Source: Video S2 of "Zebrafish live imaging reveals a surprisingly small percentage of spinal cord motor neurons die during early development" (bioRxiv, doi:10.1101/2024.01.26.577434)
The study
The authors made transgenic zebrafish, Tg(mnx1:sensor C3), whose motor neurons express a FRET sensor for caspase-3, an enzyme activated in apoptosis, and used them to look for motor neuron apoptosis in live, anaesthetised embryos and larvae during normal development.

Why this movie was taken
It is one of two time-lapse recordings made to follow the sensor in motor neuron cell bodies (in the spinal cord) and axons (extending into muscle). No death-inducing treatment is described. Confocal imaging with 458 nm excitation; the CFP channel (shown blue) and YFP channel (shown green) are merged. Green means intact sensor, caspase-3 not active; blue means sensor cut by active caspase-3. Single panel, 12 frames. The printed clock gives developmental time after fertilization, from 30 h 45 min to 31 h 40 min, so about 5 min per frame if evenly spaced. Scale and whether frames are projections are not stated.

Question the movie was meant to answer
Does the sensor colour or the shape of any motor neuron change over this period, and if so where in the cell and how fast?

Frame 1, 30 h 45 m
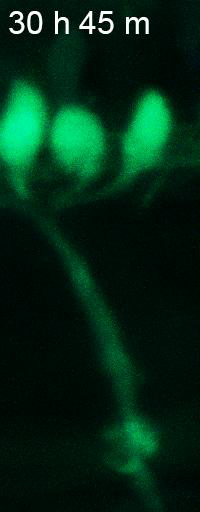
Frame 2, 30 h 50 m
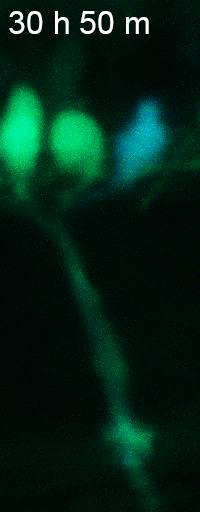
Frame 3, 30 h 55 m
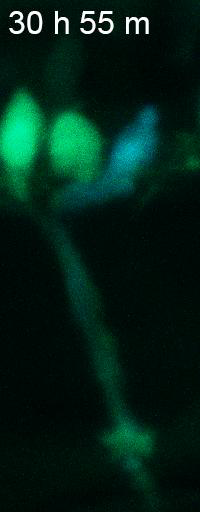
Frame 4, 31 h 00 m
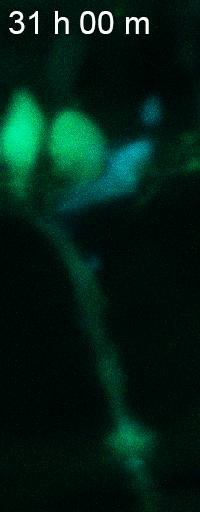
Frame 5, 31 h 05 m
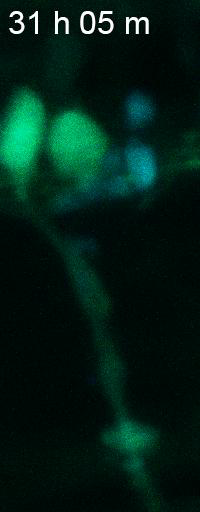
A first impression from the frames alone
One motor neuron in an untreated embryo cuts most of its caspase-3 sensor within one 5-minute interval, with no visible forewarning. Seen: at 30 h 45 m this soma is smooth and YFP-dominated like its neighbours. At 30 h 50 m the whole soma and its proximal process are CFP-dominated (ratio more than doubled, per the notes), while the neighbours barely change. Established: effector caspase activation is typically switch-like. Inference: this is spontaneous developmental apoptosis, with no slow sublethal build-up detectable at this sampling. No partly converted frame was caught, so the true rise time and any gradient across the cell remain unknown.

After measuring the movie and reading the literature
A dying motor neuron flips its caspase sensor
In a zebrafish embryo given no described death-inducing treatment, one motor neuron's caspase-3 sensor goes from intact colour to its final cut colour between two frames 5 minutes apart while its neighbours stay green, which is what the source paper itself reports from this movie.

First, what could not be tested: there is no uncleavable sensor, inhibitor, unimaged control or faster recording in these movies, so cause and mechanism are inferred.

In a zebrafish embryo at about 31 hours, with no death-inducing treatment described, one motor neuron at the end of a row dies. At 30 h 45 m its soma is smooth and as green as its neighbours, CFP/YFP display ratio 0.48. Five minutes later the soma is blue, at 1.10, and the next frame is no bluer (1.10), so the sensor signal has already reached its end level. YFP falls from 166 to 109 while CFP rises from 79 to 121, as loss of FRET predicts and bleaching or defocus does not. Neither of two neighbour somas follows (change 0.01); patch noise is about 0.02 per frame. Dim tract and process regions outside the cell do rise a little in the same step, by 0.03-0.08, far less than the soma's 0.63. The observation is confirmed for one cell.

It repeats in the one other movie. In S1, at 3-minute intervals, a second neuron goes 0.50, 0.51, 0.78, 1.01 and then stays flat. So 2 of 2 filmed dying neurons convert within about 6 minutes, and S1 contains the partly converted frame that S2 lacks.

The interpretation is partly supported. Fast apoptotic cleavage is the best reading (about 90%), since the cell then fragments. That no sublethal build-up came before is not shown: there is one pre-event frame in S2 and two in S1. Low caspase activity in living neurons and sublethal exposure hours before death in fly epithelium have been reported.

The source paper reports this result, for this cell and this interval, in its text and in Fig 3B, and gives 5-6 min in its abstract. Fast, full caspase-3 activation was already known in cultured cells. What I add is only numbers, so the score is low.

Two measurements go against tidy readings. In S1 the nerve's ratio climbs more slowly than the soma's (0.66 against 1.01 at 32 h 21 m); mixed living axons and low signal could cause this, so I do not claim axon timing. And in S1 at 32 h 18 m the process side of the soma (0.98) is ahead of its bright core (0.76), which could mean cytoplasm before nucleus, but the right side is level with the core and the top is behind it. That is one frame of one cell without a nuclear marker: a lead, at about 30%. Imaging every 10-20 s with a nuclear marker and an uncleavable sensor would test both.

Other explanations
(a) Bleaching, focus or display rescaling: <2% for the soma. CFP rises as YFP falls in one soma, neighbours steady, channels collected simultaneously. A slow drift does affect everything (neighbour 0.51 to 0.71 over 55 min) and accounts for part of the small rises in dim structures. (b) A different bluer cell entering the plane: <2%; position and process match, and S1 shows the intermediate colour in place. (c) pH or ion effect on YFP, or cleavage by another protease: about 5%; no inhibitor or uncleavable sensor. (d) Death provoked by 458 nm light, tricaine or mounting: about 10%; this cell has no unimaged control, though TUNEL in sections gives 1.2% against 1.6% by FRET at 30 hpf.

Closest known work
Nearest: the source preprint 10.1101/2024.01.26.577434 (opened): same cell, same interval, same conclusion; nothing is left as new except the numbers (ratio values, plateau by frame 2, noise estimate). PMC3503975 (opened): single HeLa cells, caspase-3 activation rapid, full and exponential; differs in cultured cells killed by anti-Fas or UV. PMC11947996 (opened): same laboratory's sensor approach in zebrafish muscle; says blue skin, stromal or neuronal cells broke into apoptotic bodies within 5-10 min in earlier studies, muscle far slower. PMC4848850 (opened): SCAT3 in mouse cerebellar granule neurons, basal and fluctuating activity, so low activity in living neurons is possible. PMC7184752 (opened): review, caspase-3 diffuses into the nucleus as the envelope leaks. PMC13687027 (opened): fly notum, sublethal caspase exposure primes later death; not testable here. PMC4858816, PMC3121597, PMC4883394: search summaries only.

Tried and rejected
Forewarning in S2 frame 1: none against 2 neighbours, n=1 frame. Forewarning in S1: +0.012, same as a control soma. Residual gradient in S2 frame 2: only 1.07-1.17. Clipping, duplicates, background offset: not the cause. Sector test of the S1 partial frame: did not give a uniform ring, so the nuclear reading was lowered. Axon timing was not kept as a claim: in S1 the soma is at 1.01 in frame 4 while the axon is at 0.66 and climbs to 0.92 by frame 11, and the plexus never passes 0.70. That looks slower than the soma, but the nerve mixes living axons, signal is low (16-27 grey levels) and drift adds to it, so neither 'same time' nor 'later' is established by my numbers. The merged masks of a check were not used for the dying cell.

